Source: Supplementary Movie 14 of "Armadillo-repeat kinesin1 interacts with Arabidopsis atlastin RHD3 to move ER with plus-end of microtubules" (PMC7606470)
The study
The authors study how the endoplasmic reticulum (ER) network of plant cells is shaped, and how the ER-fusing GTPase RHD3 (an atlastin) and the microtubule plus-end kinesin ARK1 relate to each other. They use Arabidopsis root hairs and tobacco leaf epidermal cells.

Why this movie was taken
Root hair tips are too crowded to resolve single ER tubules, so the authors turned to leaf epidermal cells, where the ER forms a flat polygonal mesh. ARK1-GFP and mCherry-RHD3 are transiently expressed together in a tobacco leaf cell. Green is taken to be ARK1-GFP, which marks growing microtubule ends as comets or dots and, when transiently expressed, also labels microtubules. Red is taken to be mCherry-RHD3, which marks the ER network and is enriched in dots. Single merged panel, a small cropped field; confocal microscopy. The printed clock runs from 0 to 46 sec over 37 frames, roughly 1.3 s apart. No scale bar is visible in the frames seen.

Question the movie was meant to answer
How do ARK1 comets or dots behave over time relative to RHD3 and the ER tubules, if they are related at all?

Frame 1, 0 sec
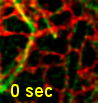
This is the thin cortical cytoplasm of a tobacco leaf epidermal cell, where two networks share a narrow layer. ER tubules join at three-way junctions into a flat polygonal mesh. RHD3, an atlastin-type GTPase, fuses tubules that meet and so makes and maintains those junctions. In plant cells generally, actin and myosin drive most fast ER movement, while cortical microtubules grow and shrink beside the mesh and can anchor or guide it. ARK1 is a kinesin that rides growing microtubule plus ends. The experiment asks whether ARK1-marked ends and RHD3-bearing tubules move together, or only cross by chance in a crowded layer.

At the start the mesh is intact: RHD3 outlines closed polygons, with brighter patches at several junctions. ARK1 coats a long, bent microtubule track, probably a bundle, that overlaps RHD3 along much of its length. The more telling site is a shorter ARK1-labelled microtubule that crosses an ER strand beside an RHD3-rich patch and ends in a bright ARK1 spot just inside the neighbouring ER-free space. Some RHD3 signal overlaps that spot, so a bit of ER may already sit at the tip. The spot is probably a plus end, but one frame cannot show growth, and overlap at this resolution does not prove attachment.

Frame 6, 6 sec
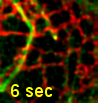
The ARK1-marked end creeps forward and its bit of ER lengthens with it. Over 6 seconds the spot moves about a quarter of its own width, small but steady enough to exceed its frame-to-frame wobble, and its distance from the crossing ER strand grows by about a fifth. The microtubule is therefore probably growing slowly, which fits a plus end. A short RHD3-bearing projection links the strand to this end, and RHD3 stays at or beside the spot throughout, overlapping it strongly by 6 seconds. A chance crossing would not be expected to lengthen with the end, so the ER is probably attached there, though this does not show that ARK1 binds RHD3 or whether the end pulls the membrane or the membrane follows it. Other work has linked microtubules to slow ER tubule extension in plants (reviewed in PMC13332829).

Elsewhere, ER strands shift and polygons change shape within seconds, most clearly in the elongated meshes farther from the long microtubule track. The track keeps its bent course as RHD3 patches rearrange along it. ER can therefore move without the tracks moving, as expected if actin and myosin drive much of this remodelling, although neither is labelled here.

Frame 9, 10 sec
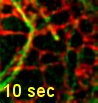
The ARK1-marked end continues its slow advance, and the ER now reaches it as a clearer short tubule. In 4 seconds the end moves a further small step, several times its wobble, while the crossing strand drifts slightly the other way, so the stub lengthens by roughly another fifth. RHD3 beside the spot thins around 9 seconds, then by 10 seconds fills a stub running from the crossing ER strand to the ARK1 spot and just past it. Because the ER end keeps up with the spot while its parent strand stays behind, extension with a growing microtubule end looks more likely than chance overlap. The stub has joined no other tubule, so there is no fusion yet. ARK1 along the microtubule behind the tip has become patchier, perhaps through unbinding or a small focus change.

Along the long track, a second ARK1-labelled strand that was only faint at the start brightens beside the first. It could be gaining ARK1 or coming into focus as part of the bundle; no advancing tip is clear, so growth is not shown. RHD3 patches slide and reshape where an ER strand meets this track, so contact there still allows rapid membrane remodelling.

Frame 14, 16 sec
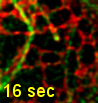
The ARK1 end creeps on with its ER stub, more slowly here: over these 6 seconds the step is only about twice its wobble, and RHD3 stays connected to the spot. What changes more is the membrane behind it. RHD3 thins along the stub around 13 seconds, fills a straight tubule through to the spot at 14 seconds, then gathers into a bright patch near the base by 16 seconds. RHD3 or membrane is probably redistributing along a stub whose end is held. Behind the crossing strand, RHD3 now follows the same line as the patchy ARK1 microtubule, suggesting that the ER lies along its side as well as at its tip. The stub has still not fused with another tubule.

The ER farther from this site remodels much faster. Paired RHD3 patches appear between neighbouring polygons by 15 seconds, and the tubules around them are rearranged a second later, without a clear ARK1 end leading them. The second strand beside the long track dims around 14 to 15 seconds and is back by 16. Coming and going this quickly, it more likely reflects focus or ARK1 binding than microtubule growth and shrinkage.

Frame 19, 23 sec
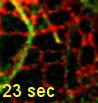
The ARK1-marked end advances faster again, carrying its ER stub deeper into the ER-free space. From 16 to 23 seconds it moves about a third of its own width, well above its wobble, and by 23 seconds ARK1 has stretched into a short streak along the microtubule axis. The crossing strand stays behind, so the stub itself lengthens instead of the whole mesh shifting. Slow plus-end growth explains this best, although sliding of the whole short microtubule is not excluded.

RHD3 stays attached throughout and at 23 seconds sits at the very tip, slightly ahead of the ARK1 streak, as expected if the ER end is held at the growing end. Behind it, RHD3 again fills the stub at 20 seconds, then gathers at its base by 22 seconds, where stub and crossing strand now meet in a broad junction. A very faint signal lies between the tip and the next tubule, but I would not call it fusion.

Distant polygons keep reshaping without any ARK1 end leading them, so microtubule-end tethering probably accounts for only part of the ER's remodelling.

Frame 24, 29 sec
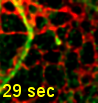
The ARK1-marked end makes its largest advance so far and draws its ER stub out with it. Between 23 and 29 seconds it moves nearly half its own width, far above its wobble, and the stub lengthens by about a quarter while the crossing strand barely moves. The end is now about twice as far from that strand as at the start, so slow microtubule growth has been sustained, with the ER following it throughout.

RHD3 never leaves the spot, but it does not consistently lead it: it overlaps the tip at 24 seconds, sits mostly behind ARK1 at 26 to 27, and overlaps it again by 29. Their order is finer than this imaging resolves, so it cannot show which molecule leads. RHD3 also thins and refills along the stub, which links tip to parent strand again by 29 seconds. The faint signal ahead has not become a bridge, so there is still no fusion.

Farther away, two parallel RHD3-rich tubules come together by 24 seconds, outline a tiny ring at 27, then leave a diffuse patch, probably a small polygon closing as junctions slide together. No ARK1 end leads this.

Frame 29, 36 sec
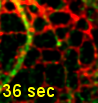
The ER stub carried by the ARK1-marked end probably makes its first connection to another tubule here. The end keeps advancing until about 33 seconds and then slows, having brought the stub close to a side strand that has itself hardly moved. Faint RHD3 appears across the gap at 33, and by 35 to 36 seconds RHD3 runs from just behind the ARK1 spot to that strand. Together with the stub and the crossing strand, this link now outlines a small closed polygon. RHD3-mediated fusion would produce such a junction, but touching or overlapping membranes could look the same, so the link must persist.

The end has therefore acted as a slow carrier: most of the gap to the side strand was closed by the stub's extension. The tubule beyond the tip does move, drifting slowly toward it. ARK1 contracts from a short streak to a compact spot, and RHD3 now sits mainly behind and beside it, at the possible new junction.

Farther away, polygons merge and reform within a few seconds with no ARK1 end leading them, so most remodelling still proceeds independently of marked microtubule ends.

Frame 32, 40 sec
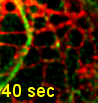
The ER tip at the ARK1-marked end gains a second, better-defined connection, this time to the tubule just beyond it. RHD3 still links tip and side strand at 37 seconds, but by 40 only a diffuse haze fills that gap, so the first junction remains unproven. Meanwhile the tubule beyond shifts toward the tip; RHD3 joins the two at the ARK1 spot by 39 seconds and still does at 40, with the stub filled behind it. Fusion there is plausible, though close contact is not excluded. ARK1 stretches and compacts without net advance, so the microtubule end has stalled and for these seconds acts as an anchor that the other tubule reaches.

Beside the long track, ER uses another route. A new RHD3-bearing tubule enters the ER-free space at 37 seconds, lengthens by 39 and reaches RHD3-rich ER along the track by 40, dividing the polygon. No ARK1 spot leads it, and it extends roughly ten times faster than the ARK1-led stub did, which makes actin–myosin a likely driver. The track may still provide a landing site.

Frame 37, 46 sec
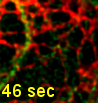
The ER end carried by the ARK1-marked microtubule end has become a junction within the mesh, and ARK1 stays with it. The end makes one more small step by 41 to 42 seconds. RHD3 continues past the ARK1 spot to the tubule beyond at 41 seconds and is still there, though unevenly, in later frames. The side link that had looked lost returns by 42 to 44 seconds, so both connections now look more like fusions than brief contacts, although continuous membrane is not proven.

The new junction then remodels. At 42 seconds small gaps lie between stub and side strand, one of them right beside the spot; the two strands meet in a Y above it by 44 to 45, and by 46 RHD3 outlines a tiny ring there, probably that gap shrinking, while the original link to the crossing strand is no longer distinct.

ARK1 at the junction spreads along the tubule beyond at 44 seconds and dims abruptly. ARK1 may be leaving the end or its microtubule may have stopped growing, but the long track dims in the same frames while RHD3 stays crisp, so a focus or signal change in ARK1 probably contributes and microtubule shrinkage cannot be inferred. Overall, this ARK1-marked end behaves as a slow guide and then an anchor for one ER tubule, while most other ER remodelling proceeds without one.

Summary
In this cortical layer, RHD3-bearing ER forms a mesh of tubules and three-way junctions beside ARK1-marked microtubules. At 0 sec a short microtubule crosses an ER strand, with RHD3 overlapping its ARK1 end. That end advances slowly and fairly steadily until about 33 sec, fastest at 23–29 sec, while the crossing strand stays behind. By 36 sec it is about two and a half times as far from that strand as at the start, and an RHD3-bearing stub has lengthened with it. The microtubule therefore probably grew slowly with the ER attached. RHD3 bridged the tip to a nearly stationary side strand from about 33–36 sec, less clearly at 40. The end stalled then, and the tubule beyond moved in and joined at the spot from 39 sec. After another small step by 41–42 sec the junction remodelled into a Y and, by 46 sec, a small ring, with the stub's original link indistinct. RHD3-mediated fusion is likely but not proven. Most other remodelling had no ARK1 end leading it, and actin–myosin probably drives much of it.

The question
The movie answers it for one event. One ARK1-marked end moves together with an RHD3-bearing ER tip as the tubule elongates (0–33 sec) and stays with it at the new junctions (33–46 sec). This supports a microtubule end guiding ER extension and connection, beyond a chance crossing. In a companion movie, with an ARK1 lacking its armadillo domain, ARK1-labelled microtubules cross an ER-free space with no RHD3 tubule following. That fits a role for this domain in the link, although the fields differ and that one is crowded. ARK1 and RHD3 overlap variably, and their order at the tip is below what the imaging resolves, so direct binding is not shown. Nor is fusion, because continuous membrane or lumen was not tested. Most ER remodelling nearby lacked an ARK1 end, including the tubule that grew at 37–40 sec. Microtubules have been implicated in slow ER tubule extension and in supporting branch points in plants, with actin–myosin a major driver of ER movement (PMC13332829).

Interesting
The ER-bound end stalls at about 33–40 sec, just as RHD3 bridges it to neighbouring tubules. Contact may slow the microtubule, or this may be an ordinary pause. With purified components, microtubules grow more slowly when their ends touch membrane, even without a linking protein (PMC7090928), but this end already carried ER before it stalled. Confidence is moderate for the slowing, low for the cause. Growth before and after contact could be compared across many ER-bound and free ends, then in mutants lacking ARK1 or RHD3.

RHD3 repeatedly thins and refills along the stub (13–16, 20–22, 24–29 sec). RHD3 may redistribute as the tubule extends, or the tubule may change width or focus. I am fairly sure of the fluctuation, but not its cause. A luminal ER marker imaged with RHD3 would separate these.

A tubule without an ARK1 spot reaches ER on the long microtubule track by 40 sec, extending roughly ten times faster than the ARK1-led stub, and an ER strand meets the track near there at 46. Microtubule sides may offer landing or fusion sites for ER moved by actin. Confidence is moderate for contact, low for function. Junction positions could be mapped against a microtubule marker, with oryzalin and latrunculin applied separately.

